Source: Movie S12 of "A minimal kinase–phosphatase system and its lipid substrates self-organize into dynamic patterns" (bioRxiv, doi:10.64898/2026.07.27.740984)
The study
The authors purify two Legionella pneumophila enzymes, the lipid kinase MavQ (converts phosphatidylinositol, PI, to PI 3-phosphate, PI3P) and the phosphatase SidP (reverses this), and add them to artificial membranes to test what the two enzymes and their lipids do without any other cell components. There are no cells in this movie.

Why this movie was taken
It follows the enzyme and its lipid substrate together. A flat supported lipid bilayer on glass (95% DOPC, 4.9% PI, 0.1% fluorescent TopFluor TMR PI; 5% total PI) is covered with buffer containing 20 nM MavQ (25% tagged with mEGFP) and 2 µM SidP. ATP was added just before imaging. Left panel, orange: MavQ. Right panel, blue: TMR PI, labelled on its fatty-acid tail, so it can still be phosphorylated and reports PI and PI3P together. SidP is not shown. Confocal imaging; the printed clock runs from 0 to 180 min over 91 frames, about 2 min apart. Scale bar 50 µm.

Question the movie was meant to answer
How are MavQ and the labelled PI/PI3P pool distributed on the membrane over time, and is there any relation between the two?

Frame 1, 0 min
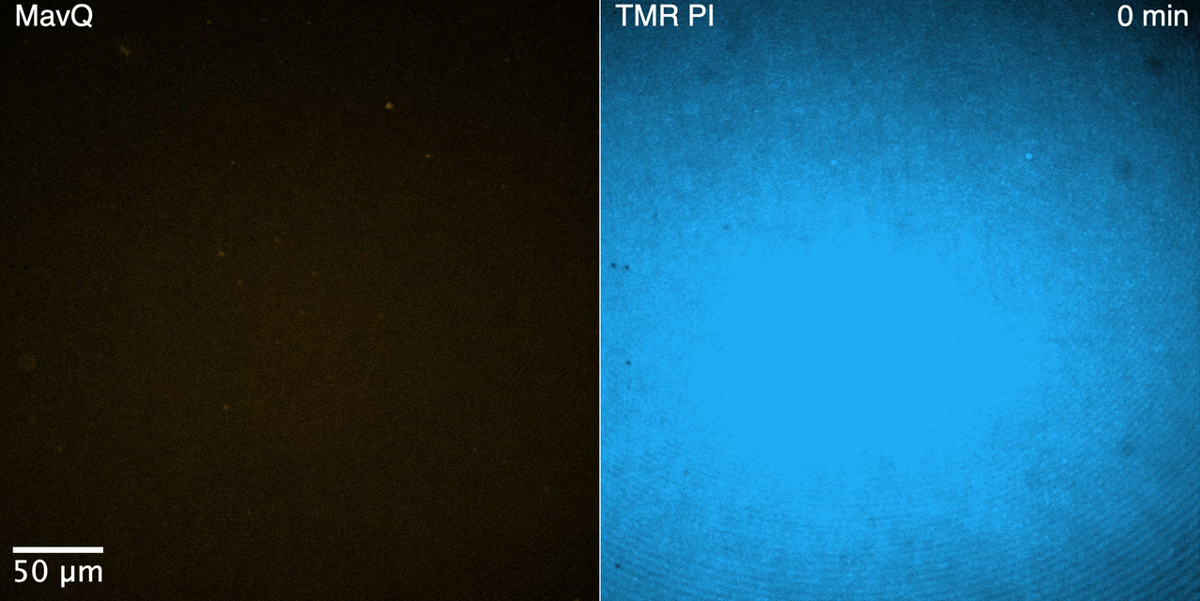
This is a minimal lipid-signalling circuit. MavQ uses ATP to phosphorylate PI into PI3P, and SidP removes that phosphate, so PI can be recycled while ATP lasts. In the Legionella host cell, such effectors rewrite the phosphoinositide identity of membranes; earlier work indicates that MavQ associates with its own product, PI3P. If that holds here, PI3P would recruit more kinase, a positive feedback that SidP opposes. With both enzymes exchanging between buffer and a fluid bilayer, this chemistry could in principle break an even membrane into patches or waves. The experiment asks whether it does, and whether the lipids themselves move with the enzyme. Because the TMR tag stays on the lipid through both reactions, a local change would suggest redistribution of the PI/PI3P pool rather than conversion alone, unless the dye's brightness changes.

Just after ATP addition, MavQ has not built up detectably on the membrane: its signal is near background apart from a few specks, probably small aggregates or lipid debris. Most of it is presumably still in solution. TMR PI forms a continuous sheet without domains, consistent with an intact, mixed bilayer; its bright centre probably reflects uneven illumination, and saturation there could hide small differences.

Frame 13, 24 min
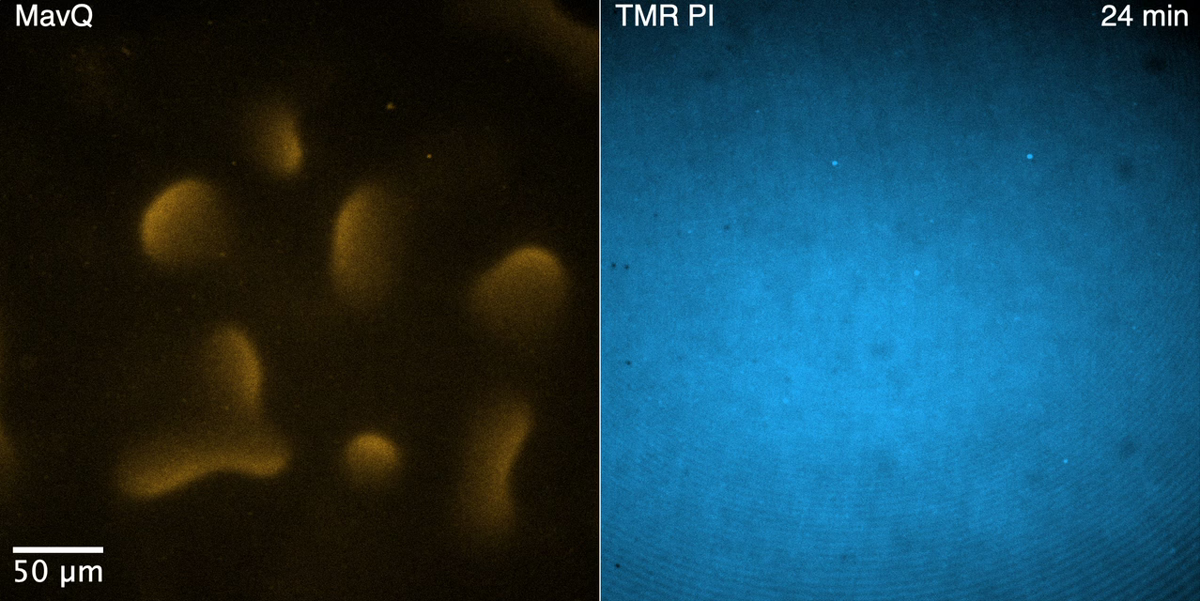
MavQ has broken the uniform membrane into self-organized patches, as expected if the kinase recruits itself through its product PI3P while SidP opposes it. There is a lag: the membrane stays almost free of MavQ through 8 min, then faint, diffuse patches tens of micrometres wide appear by 12 min. Probably SidP, at 100-fold molar excess, holds PI3P down until local production passes a threshold.

From 16 min the patches brighten and become polarized, with one sharp MavQ-rich edge fading into a diffuse side. They are travelling waves rather than fixed domains, and the sharp edge is the rear: between 16 and 22 min a bar-shaped patch moves toward its diffuse side. MavQ therefore probably loads gradually at the front and leaves abruptly behind. Neighbouring waves already interact, two fusing end to end by 20 min and separating again by 24.

The lipid responds too. Once patches brighten, at about 14-18 min, TMR PI corrected for uneven illumination is roughly 2% dimmer under dense MavQ than beside it. The labelled PI/PI3P pool is thus slightly depleted there, not concentrated. Overall TMR drops by about a fifth within 4 min and then nearly levels; bleaching alone would not readily give that step.

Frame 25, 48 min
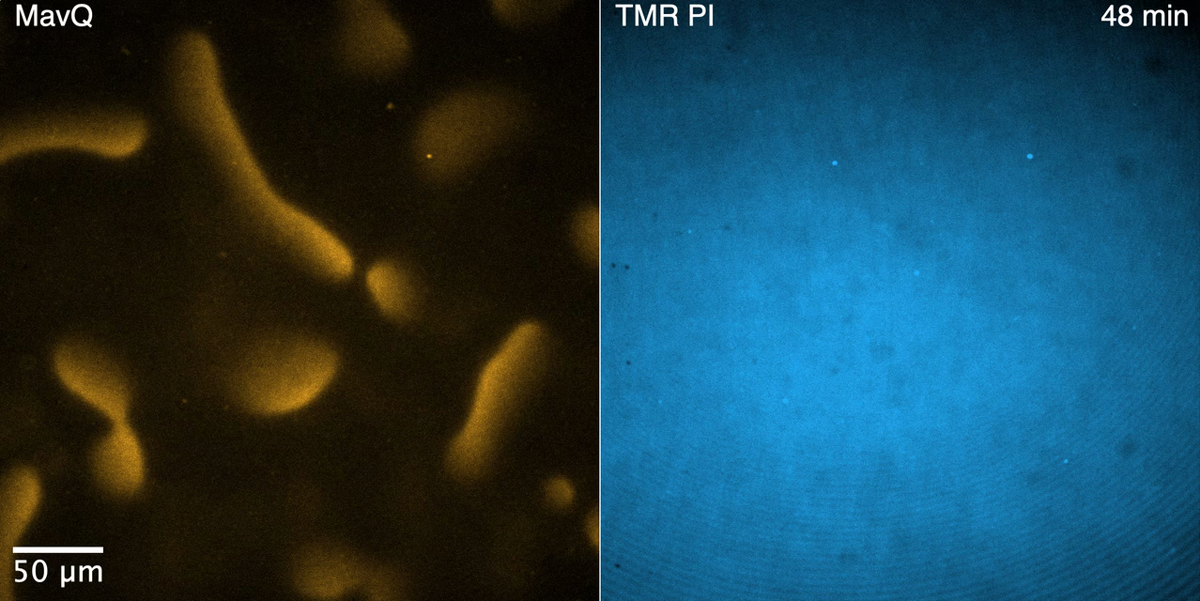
The MavQ patches are self-propagating waves. Single patches can be followed for 15-20 min at roughly 8-9 µm/min, some in opposite directions past stationary specks, so neither buffer flow nor drift carries them.

The longer tracks confirm that the sharp MavQ edge is the rear: a round patch sharp on one side travels toward its diffuse side, and several others do the same. MavQ builds up at the front, probably as PI3P production recruits more kinase, then leaves abruptly. SidP is not shown here, but in a companion movie of labelled SidP it sits within the patches and is richer relative to MavQ at the rear than at the front, as if it overtakes the kinase there. In MinDE waves, MinD likewise rises gradually and drops sharply where its antagonist MinE accumulates [PMC3854456].

Patches can also empty from within: one is a ring at 26 min, and another clears a spot inside itself at 44 min and opens into a bar by 46. Some waves have lengthened into bands, one about 150 µm long, and a single elongated patch at 46 min is splitting through a narrow neck at 48.

TMR PI, corrected for uneven illumination, is 2-3% dimmer under each MavQ wave, so a weak depletion of labelled lipid travels with the kinase.

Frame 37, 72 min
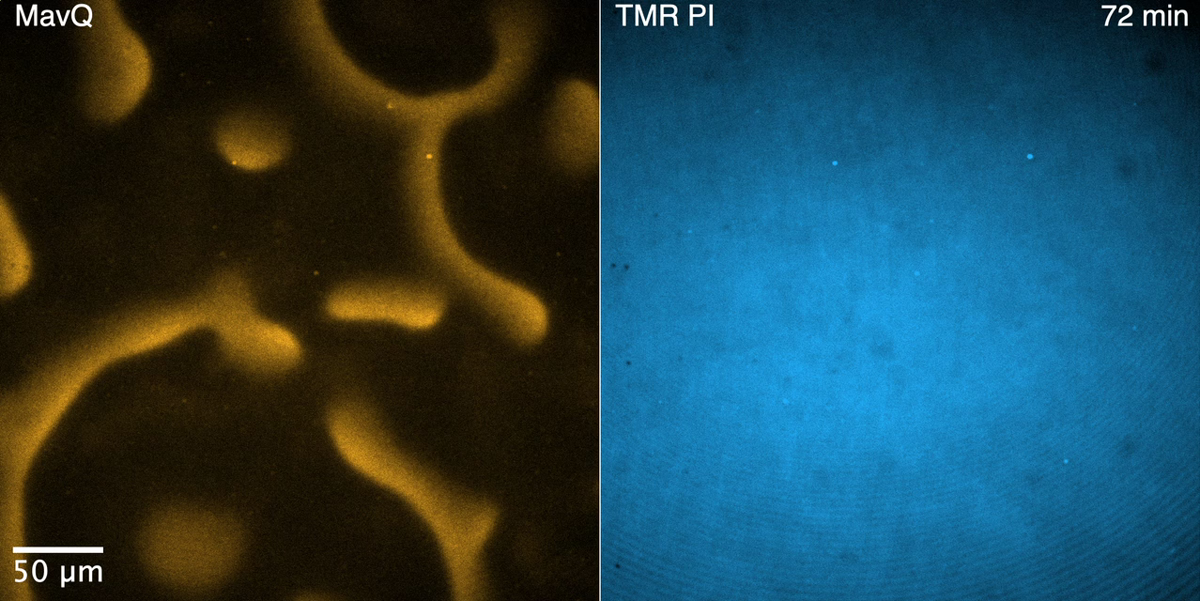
The MavQ waves keep fusing and then breaking apart, which suggests an excitable membrane in which kinase recruitment competes with local loss. A patch joins the end of the long band by 54 min. By 60 min the junction has mostly collapsed, leaving two small bright patches with sharp edges facing each other. The upper one then moves away at about 7 µm/min, sharp edge behind, supporting the rear assignment; the lower one is taken up by the arc below by 62 min. The earlier necked pair had separated by 50 min, completing its split.

Other waves lengthen into arcs and branched bands, one cleared on its inner side as it sweeps outward. A diffuse MavQ patch appears in that cleared area by 70-72 min, so the membrane can recruit kinase again within minutes. Probably SidP has reset PI3P to PI there, and MavQ refills it from solution.

TMR PI, corrected for illumination, is about 2.5-3% dimmer beneath the bands, arcs and patches and regains its level where they have passed. The depletion is therefore reversible and travels with MavQ.

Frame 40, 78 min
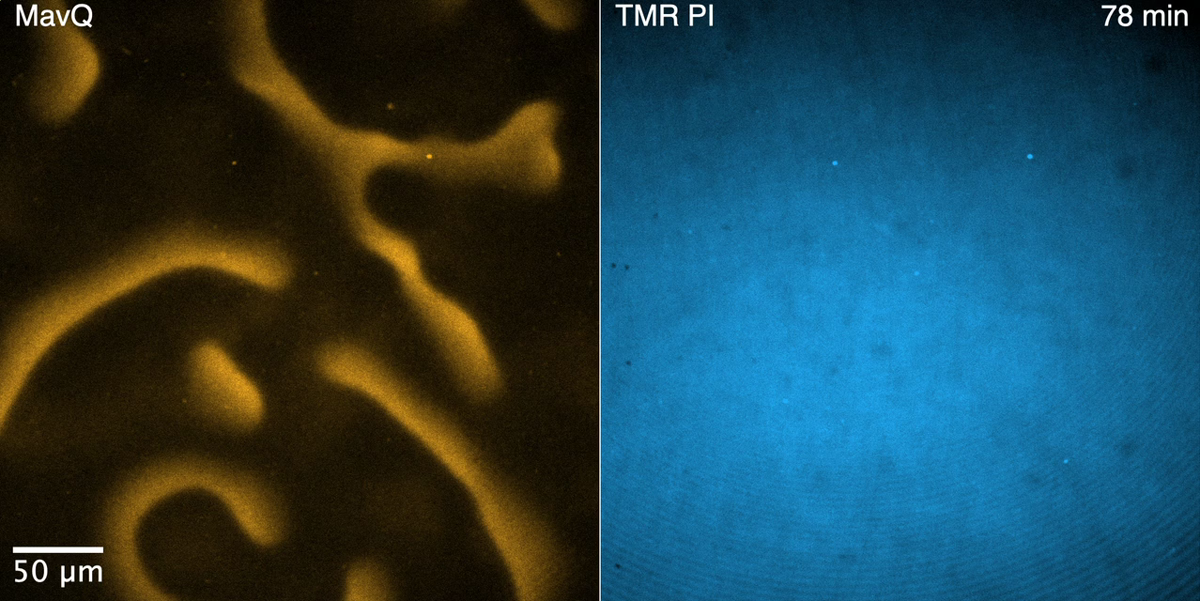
New MavQ waves arise here too when a patch collapses from its interior outward. The diffuse patch that refilled the cleared area loses MavQ at its centre by 74 min, becoming a ring. The ring opens by 76 min and is a widening arc by 78 min, with its sharp inner edge advancing at roughly 5-6 µm/min. This strongly supports the sharp edge as the rear: MavQ has probably been at the centre longest, so SidP prevails there first while the kinase still recruits itself at the rim. How removal is delayed is not visible.

Elsewhere, waves that meet at their diffuse fronts fuse rather than pass through each other. A short bar joins the branched band by 74 min, and two more patches do so by 76 min; the joined arms then thin or retract. The patch on the long band necks and detaches by 76 min, and the two separate with their sharp rears facing each other.

TMR PI, corrected for illumination, carries both the arc and the bands as 2-3% dips. The lipid pool is pushed down wherever MavQ becomes dense, and the dip takes on the new shape within minutes.

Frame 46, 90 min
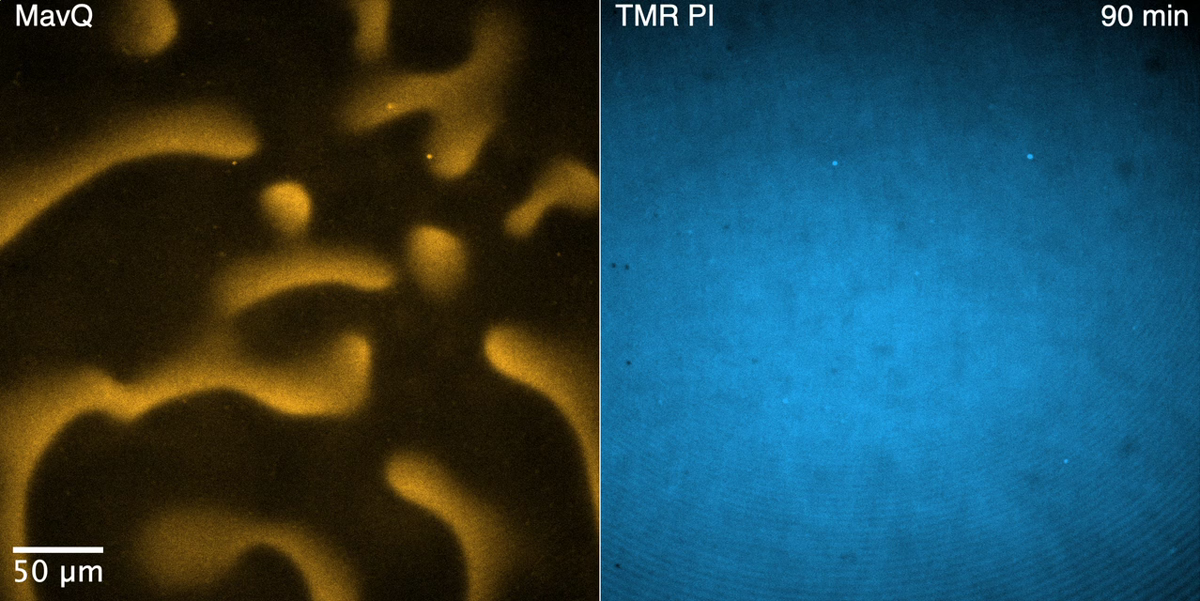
Where two MavQ fronts collide, they annihilate, and this keeps remodelling the pattern. The lower arm of the branched band meets the long band front to front at 80 min and fuses by 82. By 84 the joined stretch is narrow, bright and sharp on both sides, and by 86 it has broken, leaving two separate bands. Probably neither front has fresh membrane left to recruit kinase onto, so SidP-driven loss closes in from both rears. A small patch left by the breaking arm vanishes within 2 min, perhaps too small, or too enclosed by just-cleared membrane, to sustain itself. The upper left band likewise fuses with the rest of the branched band at 82 min, which breaks beside the junction by 84.

Free ends carry on: the arc sheds a patch that joins the expanding lower band by 90 min, and the upper left band sheds a round one from its newly gained tail. The lower band advances at about 5 µm/min, sharp rear behind. Diffuse MavQ re-enters the area the ring cleared, supporting membrane recovery within roughly 10-15 min.

TMR PI, corrected for illumination, stays 2-3% lower under MavQ throughout, and its dip joins and parts with the waves.

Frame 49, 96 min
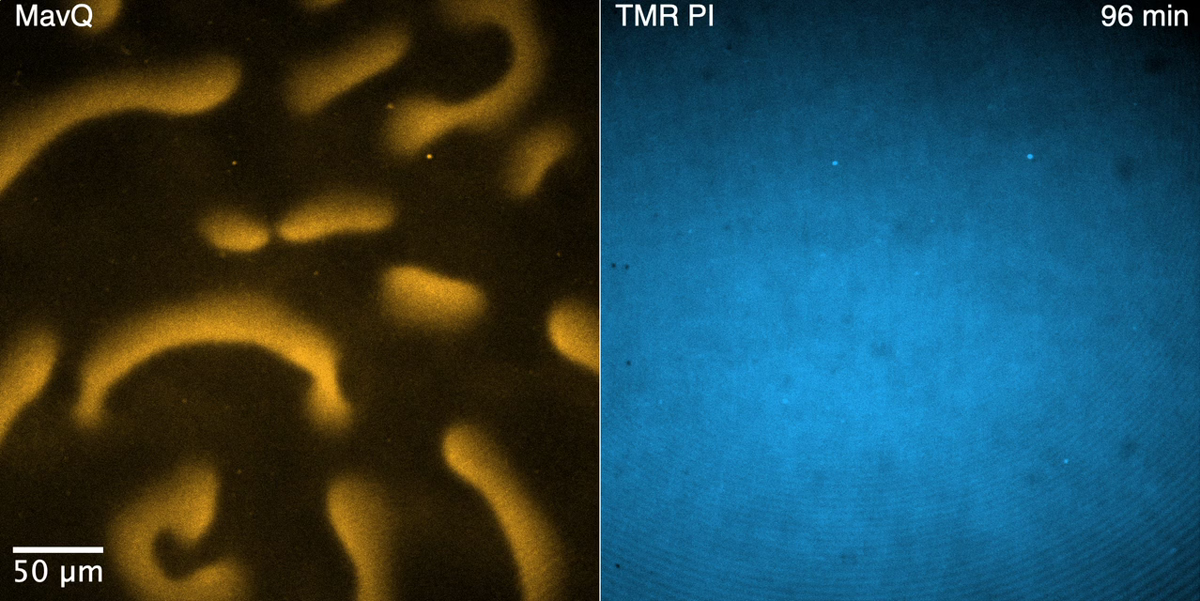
MavQ waves keep forming and cutting one another, and this interval repeats two behaviours seen earlier. A diffuse MavQ patch low in the field separates from its neighbouring arc by 92 min, loses MavQ from a small hole inside it at 94 and opens into a C by 96. This further collapse from within supports the idea that removal follows recruitment after a delay, probably as SidP overtakes the kinase where it has sat longest.

The small round patch runs front-first into the middle band by 92 min. The band is whole at 94 but has split near that site by 96, fitting collision and local loss of both fronts. The patch that joined the band's other end also detaches, sharp rear toward the band.

The large lower band breaks at its kink, and the freed arc's ends bend back toward the membrane it cleared. Such curling, also seen in the upper hook, could start spirals, but no full turn is visible.

TMR PI, corrected for illumination, is about 2.5-3% lower under these waves, including the middle and lower bands, so the lipid pool mirrors the kinase weakly and in reverse.

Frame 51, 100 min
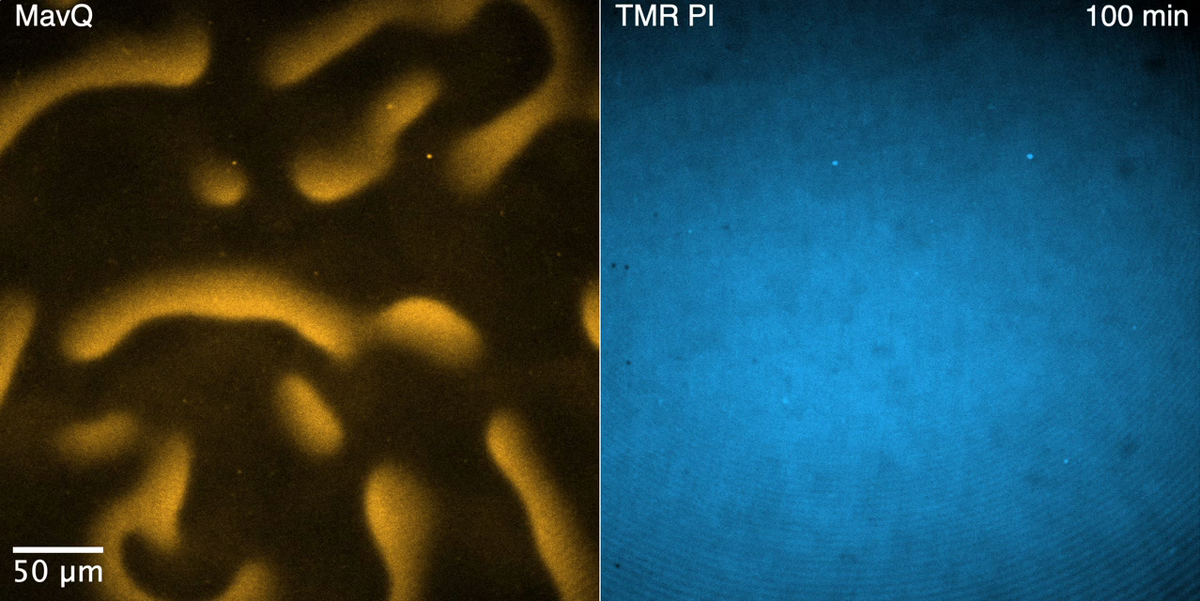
MavQ waves now shed their curled ends instead of winding into spirals. The freed arc necks near both tips: a small patch is off its left end by 98 min, while a notch opens on the outer side of the right neck, and by 100 that tip is a separate bar moving into the cleared membrane. So the curling noted earlier has not led to rotation here. Probably these tips enter recovered membrane and keep recruiting kinase, while SidP-driven loss cuts the narrow bridge. The arc itself straightens as it advances.

The upper hook also drops its tip by 98 min as its arm fuses with a neighbouring patch. By 100 the shed tip has joined the advancing middle band, and a faint MavQ bridge links the arc to the patch beside it. The small remnant of the split band shrinks but still travels at about 6-7 µm/min, so small waves can survive at least briefly.

TMR PI, corrected for illumination, shows the arc and its curled right end as a dip of 2.5-3%, so lipid depletion follows MavQ even into these small structures.

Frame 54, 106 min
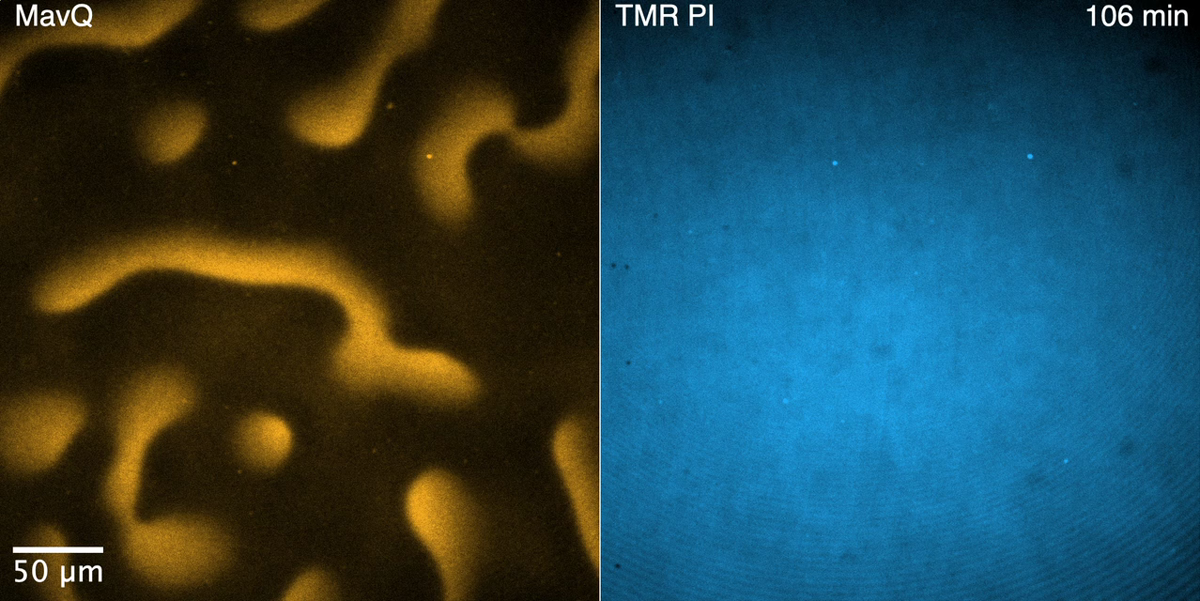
MavQ waves can also join side by side without immediate annihilation. The faint bridge between the arc and its neighbour is solid by 104 min, and by 106 they form one S-shaped band. The two halves keep opposite polarity: the arc still advances away from the membrane it cleared, while the former patch moves the other way. Because neither front ran into the other, each probably still has recovered membrane on which to recruit kinase, so the joint holds for now.

In the C, a nearby patch joins the arm by 102 min, pinches by 104 and is free by 106, sharp rear toward the arm. A diffuse lobe refills the hole emptied at 94-96 min, again giving recovery in about 10 min.

Small waves can persist: the shed bar rounds up and travels at about 5 µm/min, and the small patch near the split band enlarges at roughly 5-7 µm/min, so shrinkage is reversible.

TMR PI, corrected for illumination, shows the S-shaped band as one continuous dip of about 2.5-3%, so the new joint depletes labelled lipid as its parent waves do.

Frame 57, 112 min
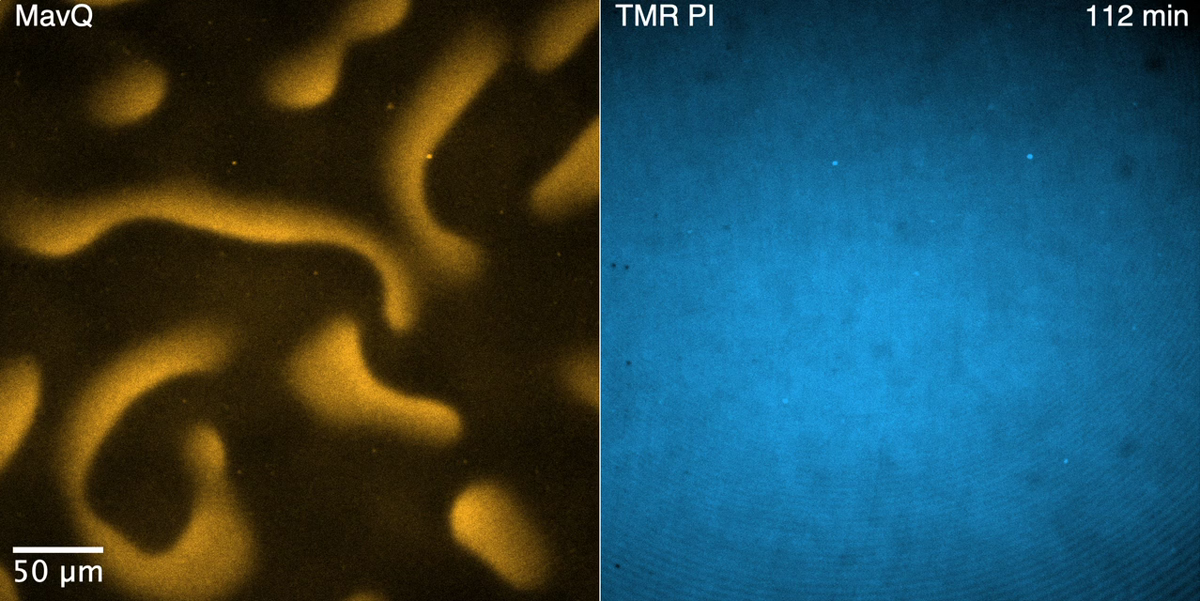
The side-by-side MavQ joint proves temporary. The S-shaped band narrows at its junction from 108 min and breaks by 112. At that neck, the sharp rears of two oppositely moving halves close in from either side, so SidP-driven loss probably outpaces kinase recruitment across the bridge. Both halves survive and keep their polarity, unlike waves that collide front to front.

A free wave can also grow at its ends. The upper hook drops its connection by 108 min, then lengthens into an arc roughly twice as long while its rear advances at about 4 µm/min, suggesting recovered membrane where MavQ can recruit more of itself.

The C curls around its cleared membrane as its lower lobe extends. The small round patch, travelling at about 5 µm/min, meets that lobe by 112 min, again with opposite polarity.

TMR PI, corrected for illumination, dips by 2.5-3% under the separated band, the curled C and the patches, while the membrane between them is higher. The lipid contrast therefore breaks and lengthens with MavQ.

